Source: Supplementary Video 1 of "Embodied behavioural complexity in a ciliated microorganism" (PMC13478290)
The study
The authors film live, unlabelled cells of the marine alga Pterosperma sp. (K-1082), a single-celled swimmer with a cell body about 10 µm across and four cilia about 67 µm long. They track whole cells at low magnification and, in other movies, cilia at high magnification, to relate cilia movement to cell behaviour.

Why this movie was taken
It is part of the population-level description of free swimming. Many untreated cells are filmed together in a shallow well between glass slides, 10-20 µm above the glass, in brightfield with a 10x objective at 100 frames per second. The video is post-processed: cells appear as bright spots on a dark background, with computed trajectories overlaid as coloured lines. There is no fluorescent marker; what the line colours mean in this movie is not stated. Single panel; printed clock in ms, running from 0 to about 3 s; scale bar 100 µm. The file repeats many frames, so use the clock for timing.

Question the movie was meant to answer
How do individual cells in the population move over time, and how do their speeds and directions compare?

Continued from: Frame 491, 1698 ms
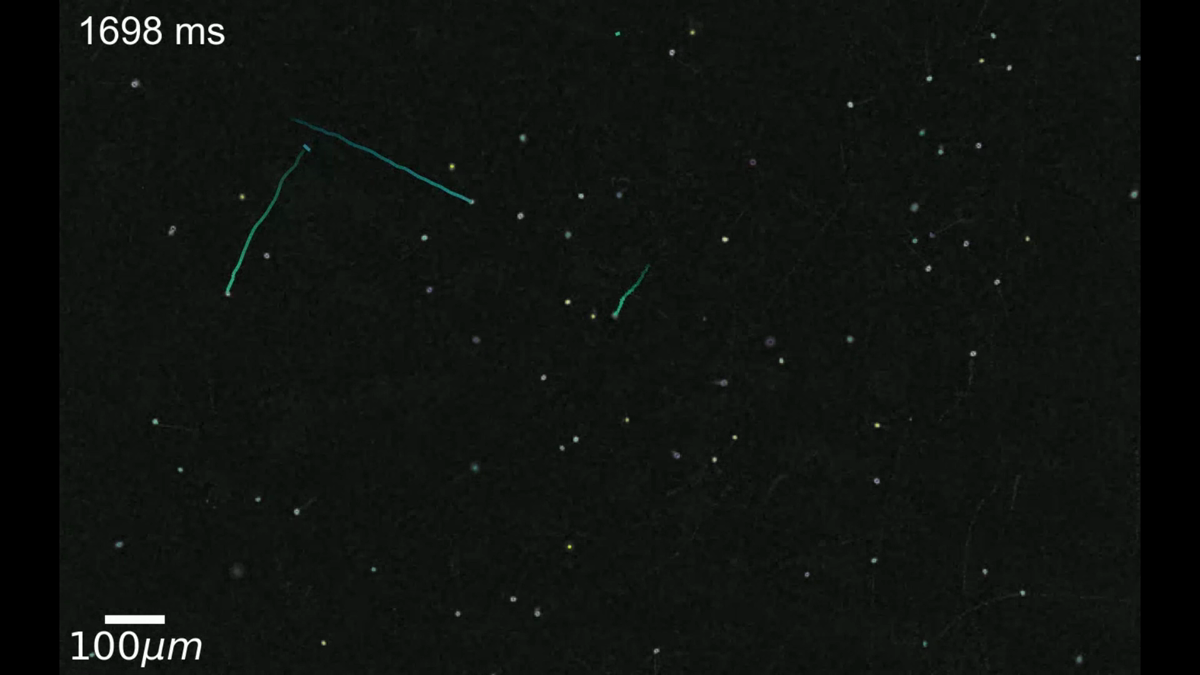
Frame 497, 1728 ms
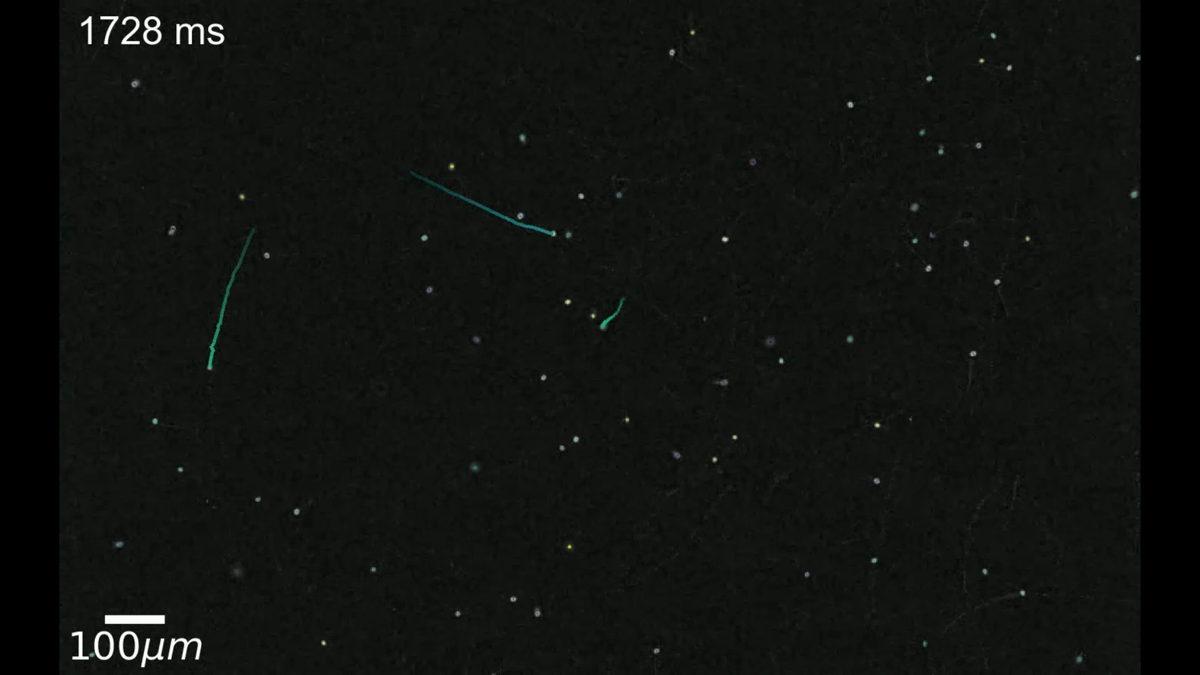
No clear new dart starts here, and all three runners lose speed. The passing swimmer makes its closest approach so far: it skims within about 12 µm of a resting cell, and that cell has not moved 10 ms later. A ciliary touch seems likely if both lie at one depth, yet it triggers no immediate start; a different depth, an unresponsive state or a delayed response could explain this, since an earlier approached cell launched only about 40 ms by the clock after its closest pass.

The passer slows from about 5.5 to 4.6 mm/s and deflects about 9° away from that cell, so hydrodynamic or ciliary contact may steer it, although a spontaneous beat change would look similar. It now nears a second resting cell, about 25 µm away.

The recruit weakens from about 4.7 to 3.6 mm/s, with a small sideways jog in its otherwise smooth path, perhaps one uneven ciliary stroke or a tracking slip. The blurred cell creeps toward rest at around 1 mm/s or less, beside a cell that stays put, continuing its graded loss of thrust.

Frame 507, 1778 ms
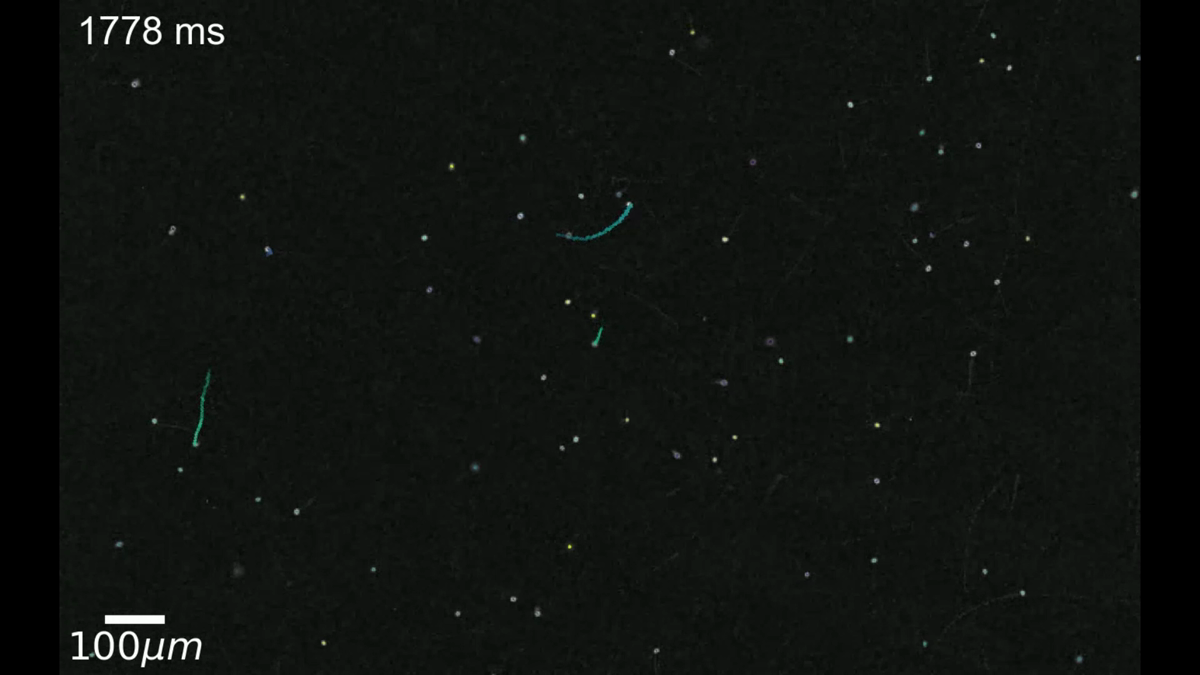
The passing swimmer loses power and turns steadily, while a previously resting cell makes a tiny jerk. The passer crosses almost over the second resting cell without displacing it, so they may lie at different depths, or that cell may be unresponsive. It then veers about 70°, drops from roughly 3.6 to 2.6-3 mm/s, and its path starts to ripple again, probably as weaker, less symmetric beating exposes the body wobble. The cell it skimmed at 1718 ms still has not moved, making a delayed start there less likely.

The recruit fades from about 3 to 1.8 mm/s, whereas the blurred cell still creeps at about 0.65 mm/s, so weak thrust persists.

The jerking cell sits about 40 µm from the recruit's earlier path. It shifts some 12 µm between 1748 and 1768 ms, then barely moves. The recruit's flow is long gone, so its own brief ciliary stroke is likely, whether spontaneous or a delayed response.

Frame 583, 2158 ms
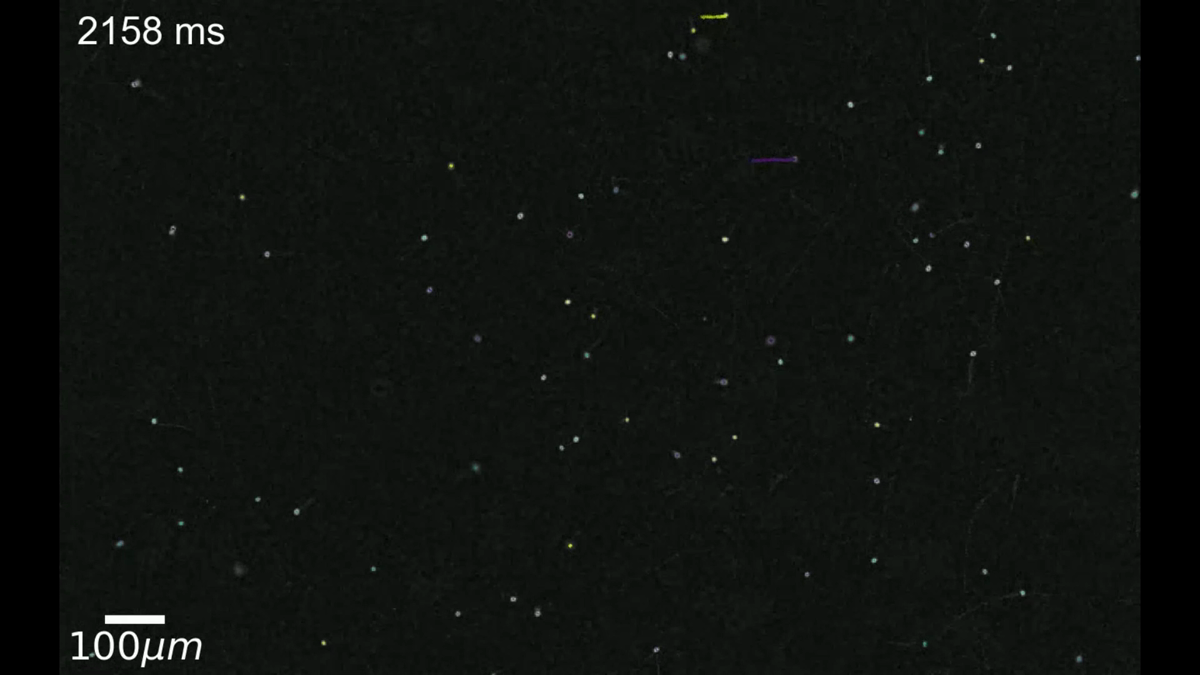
All three runners reach rest while other cells start independently, so the population remains mostly parked. The passing swimmer bends back into a straighter heading but fades through averages of about 2.1, 1 and 0.6 mm/s by the clock, then settles within roughly 20 µm of a resting cell. The recruit declines similarly, from about 1.3 to 0.5 mm/s, and the blurred cell stops too, strengthening the case for graded loss of ciliary thrust.

A cell still resting at 1938 ms makes a small hook by 1968 ms, then leaves fast and fairly straight, averaging about 4 mm/s until 2028 ms. It probably rearranges its cilia before full propulsion. No swimmer is visible nearby when it starts.

Another swimmer enters at the field edge by 1988 ms and reaches about 4 mm/s. The two cross paths and come within about 50 µm at 2018 ms, inside one cilium's length, yet neither swerves sharply, so such a pass need not disturb a running cell, or they lie at different depths. The entrant fades to about 1.1 mm/s and passes some 20 µm from a resting cell without starting it, again suggesting encounters are not sufficient. After 2088 ms, a blurred resting cell darts, covering about 70 µm by 2158 ms, far from any visible swimmer, consistent with spontaneous initiation.

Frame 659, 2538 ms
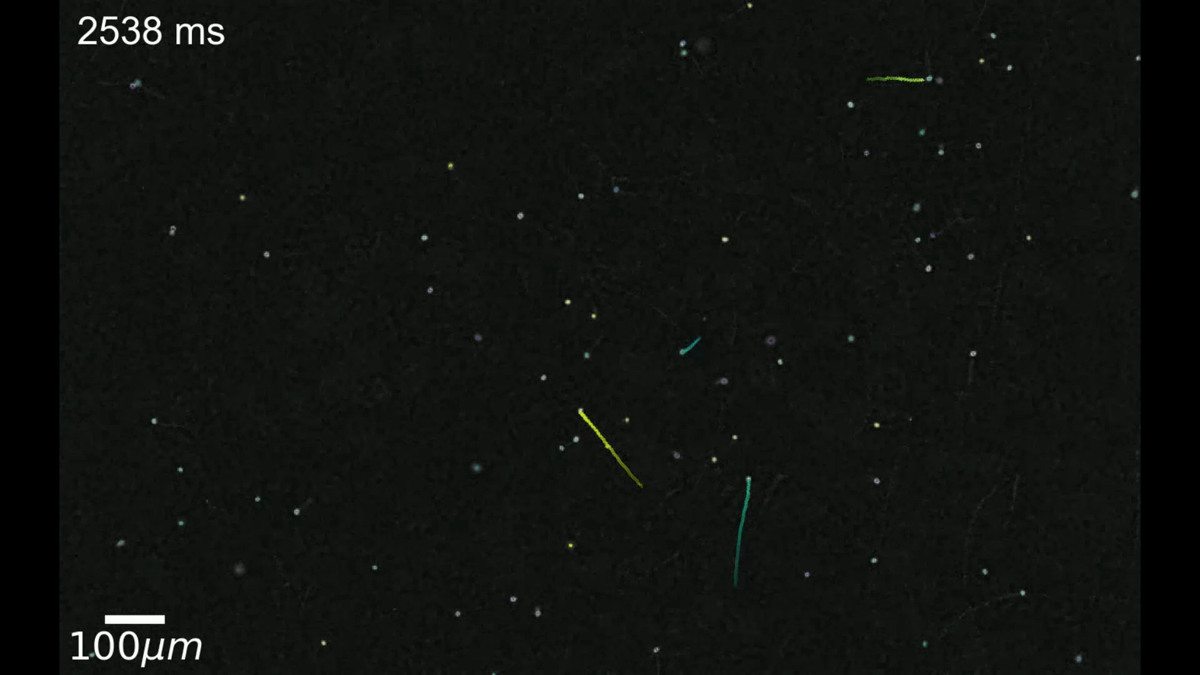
The population stays mostly parked while swimmers turn over, with more encounters and stop-start behaviour. One resting cell launches by 2198 ms, runs about 120 µm almost over a resting cell and pauses beyond it by 2248 ms; the crossed cell ends displaced by about 20 µm, perhaps pushed. The runner restarts by 2338 ms and passes two resting neighbours. Both seem to keep their places, so one cell probably makes both bursts, although the overlap leaves identity uncertain. It then fades through about 3.4, 2.3 and 1.1 mm/s by the clock.

Elsewhere, one of a close pair jerks some 20 µm by 2308 ms, and a neighbour within ciliary reach launches only at 2388 ms, so direct triggering is less certain. As this launcher passes the pair, the jerked cell shifts again by about 20 µm, pushed or stirred by touch. The launcher turns sharply by 2428 ms, probably by rearranging its cilia, peaks near 5.5 mm/s and eases to about 2 mm/s. Another resting cell darts some 60 µm and blurs, probably leaving the focal plane.

Two swimmers enter at one field edge. One turns roughly at right angles at 2408 ms and surges to about 6 mm/s; the other peaks near 5.4 mm/s. Both then ease to 3-4 mm/s.

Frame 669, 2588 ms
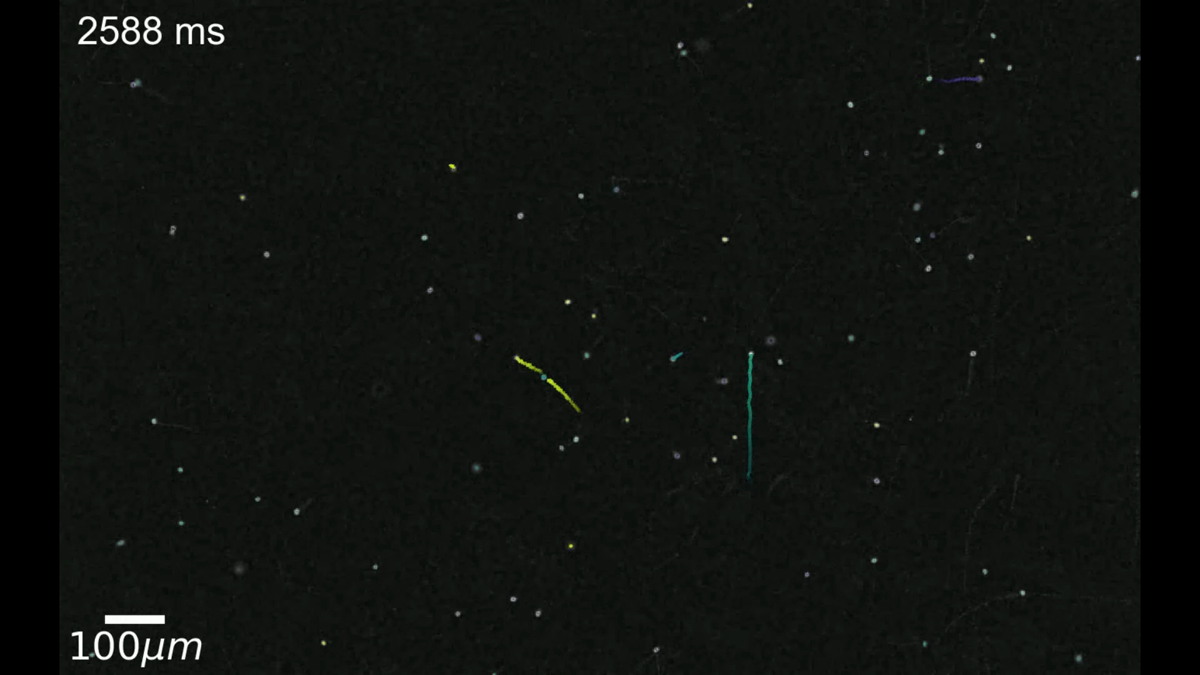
Four swimmers are still running and no full dart starts. The two straight runners diverge in behaviour. One holds about 3.5 mm/s by the clock, rises to about 4.4 mm/s at 2558-2568 ms while its smooth path begins to ripple, then eases back to about 3.5 mm/s. Stronger beating or a changed ciliary arrangement could bring out the wobble, although sampling of a fast beat can do so too. It passes about 25 µm from a resting cell without starting it.

The other holds about 2.5-3 mm/s and crosses directly over a resting cell, which is not displaced, so the two probably lie at different depths. Its heading swings by roughly 20° around the crossing, but it was already bending beforehand, so steering by contact is unproven.

The earlier sharp-turning recruit probably also passes a resting cell: motion continues along the same heading beyond it, fading from about 1.5 to 1 mm/s. The track label changes there, so a relay, with one cell stopping and its neighbour starting, cannot be excluded. The fourth swimmer creeps near 0.4 mm/s, its thrust almost gone.

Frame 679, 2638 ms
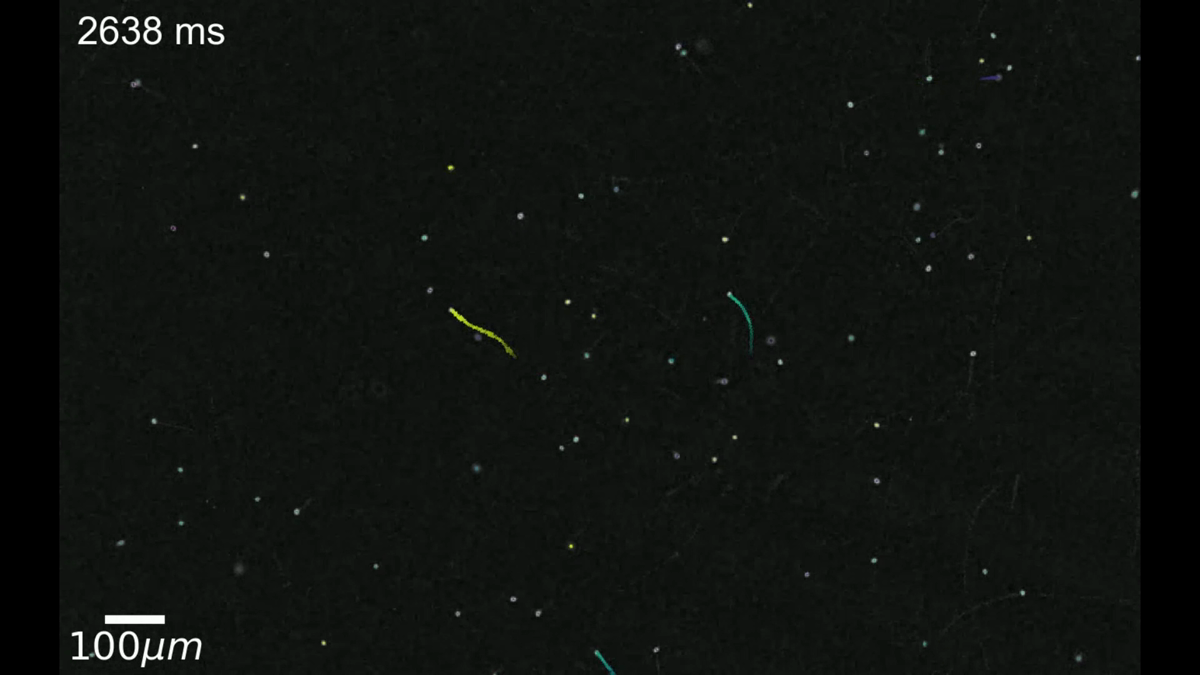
One cell of a close pair launches, while the two main runners weaken. The pair nearly overlaps until 2588 ms, one cell swings about its partner by 2598 ms, and it then covers about 100 µm by 2628 ms, peaking near 5-6 mm/s by the clock before easing to about 2.7 mm/s. Its partner stays put and no swimmer is nearby, so the start may be spontaneous or provoked by the partner's cilia. No track marks this dart, so the overlay can miss fast starts.

The rippling runner drops from about 3.4 to 2 mm/s by 2608-2618 ms, loses its wobble and arcs by some 50°, probably as ciliary thrust becomes weaker and less symmetric. It then holds near 2 mm/s.

The other runner continues near 3 mm/s, slowing slightly at the end. Its path keeps weaving, so its earlier swing at the crossing looks more like an intrinsic undulation than contact steering. It passes another blurred resting cell at about 15 µm without starting it. The recruit fades to about 0.5 mm/s, and the creeping cell stops.

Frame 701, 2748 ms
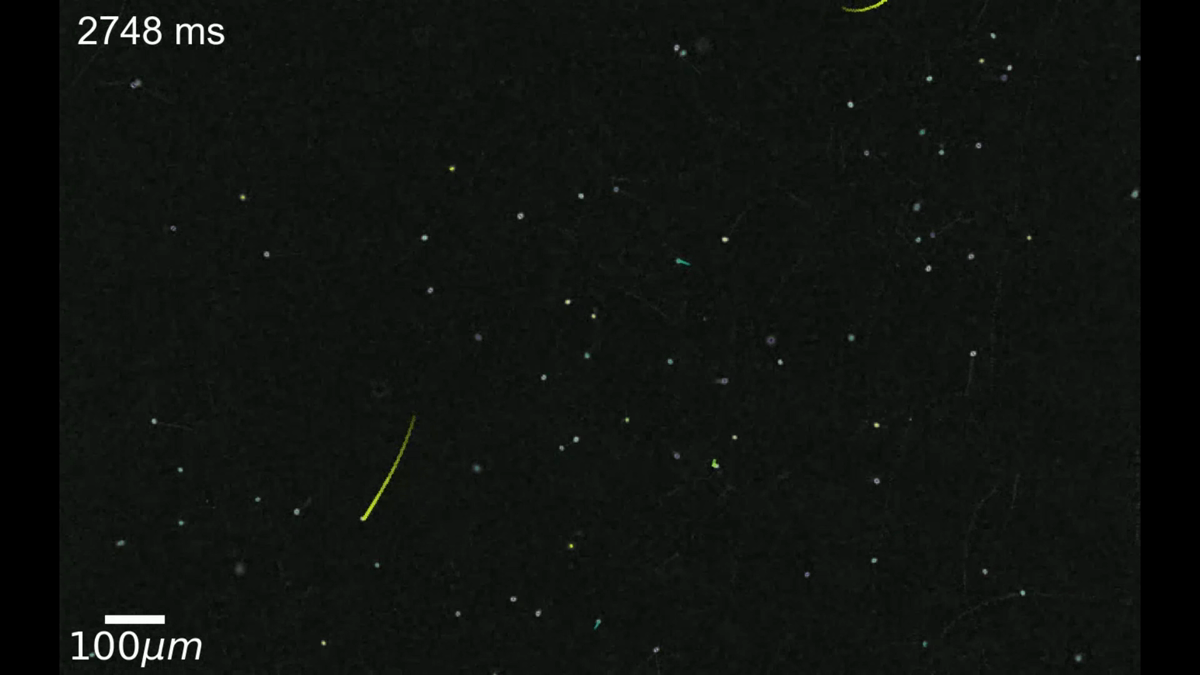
The weaving runner turns sharply and regains power, showing that fading thrust need not end a run. It slows from about 2.9 to 1.4 mm/s, turns roughly 95° within 10 ms of 2658 ms, and leaves at about 4.8 mm/s, so its cilia probably rearranged and re-engaged. It turns about 30 µm from a resting cell, well within one cilium's length, so contact avoidance is possible. The resting cell neither starts nor shifts, however, and slowing came first, so a spontaneous switch fits too. The runner's wobble then shrinks as it eases to about 3.7 mm/s on a gentle arc.

The other main runner fades from about 2 to 0.3 mm/s without such a rescue, and a swimmer near the opposite edge creeps to near rest.

A cell at the field edge starts after 2638 ms with no visible neighbour, swims near 3 mm/s, then slows and curves out. Another resting cell makes a hook of about 10 µm by 2748 ms, possibly a launch onset.

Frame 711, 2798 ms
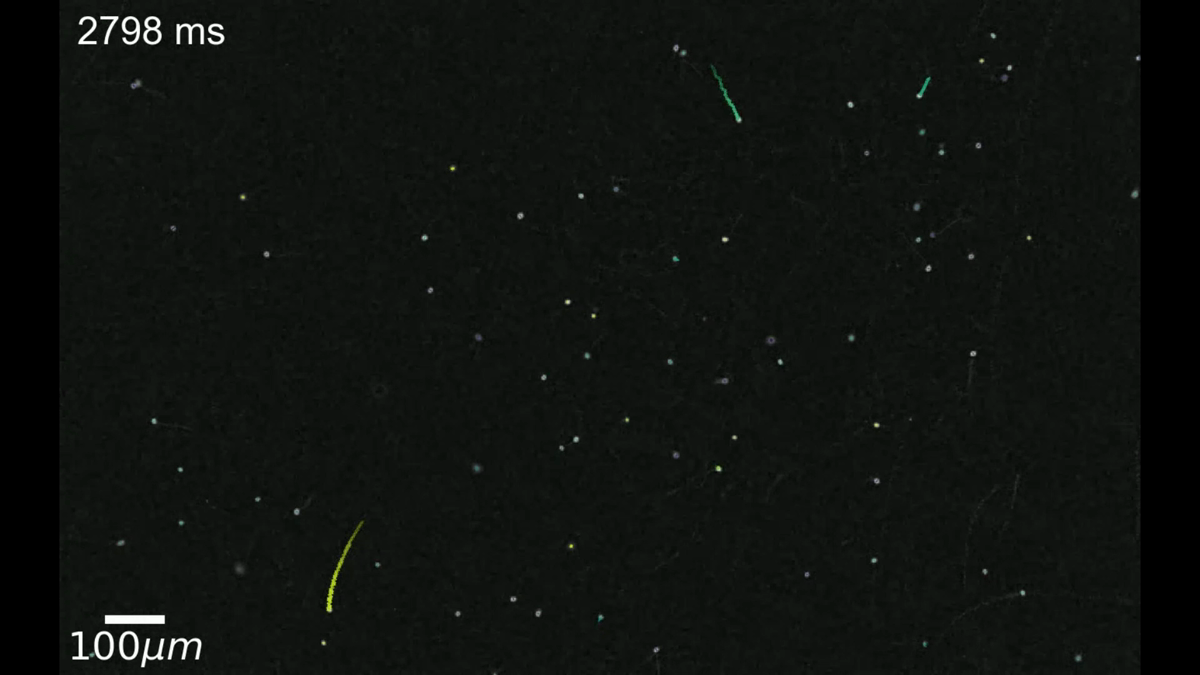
Two more cells start swimming, while the weaving runner's recovered burst begins to fade. The runner eases from about 3.6 to 3.1 mm/s by the clock and bends by some 20°. Its path stays smooth until about 2768 ms and then ripples again, so its beat has probably shifted, although a small change in beat rate relative to the sampling could alone reveal the wobble. A resting cell about 60 µm ahead has not moved.

One new swimmer begins as a blurred cell and sharpens by 2768 ms as it runs at about 3-3.5 mm/s on a wavy path. It is evidently climbing or diving into focus, so its path is longer than the projected one. It leaves about 35 µm from a resting pair that stays put.

The other is still until 2788 ms, then covers about 30 µm by 2798 ms, reaching near 3 mm/s within a single displayed step. No swimmer is nearby, so internal initiation is likely.

The hooking cell shifts only about 10 µm more and settles, which argues against a launch onset.

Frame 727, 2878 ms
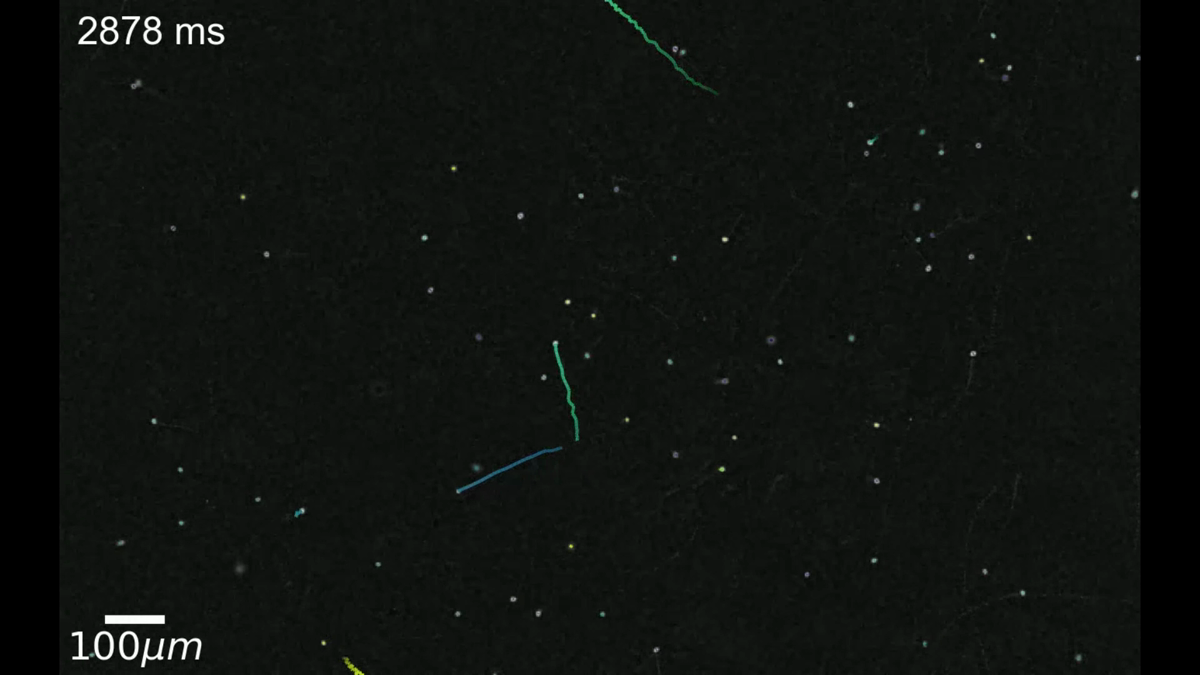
Two resting neighbours launch together, the tightest coupling so far. They lie about 28 µm apart, well within ciliary reach, and neither moves until after 2848 ms. By 2858 ms both are running, so the starts fall within one displayed step, and each reaches about 7 mm/s by the clock on headings roughly 100° apart. Diverging rules out shared drift, so each swims on its own thrust. One cell's first strokes probably stimulated the other by touch or flow. A common disturbance is possible, but no swimmer is visible nearby, and sampling cannot show which cell led. One passes about 23 µm from a blurred cell that has not started.

The wavy swimmer slows to about 1 mm/s, reverses by some 165°, then reaches 6-7 mm/s and leaves the field, probably after a rapid ciliary rearrangement. It passes about 20 µm from a resting pair without starting either cell.

The other recent starter fades from about 4 to below 0.5 mm/s beside a resting cell. The weaving runner continues its existing arc past another and exits near 3 mm/s, so contact steering is unproven.

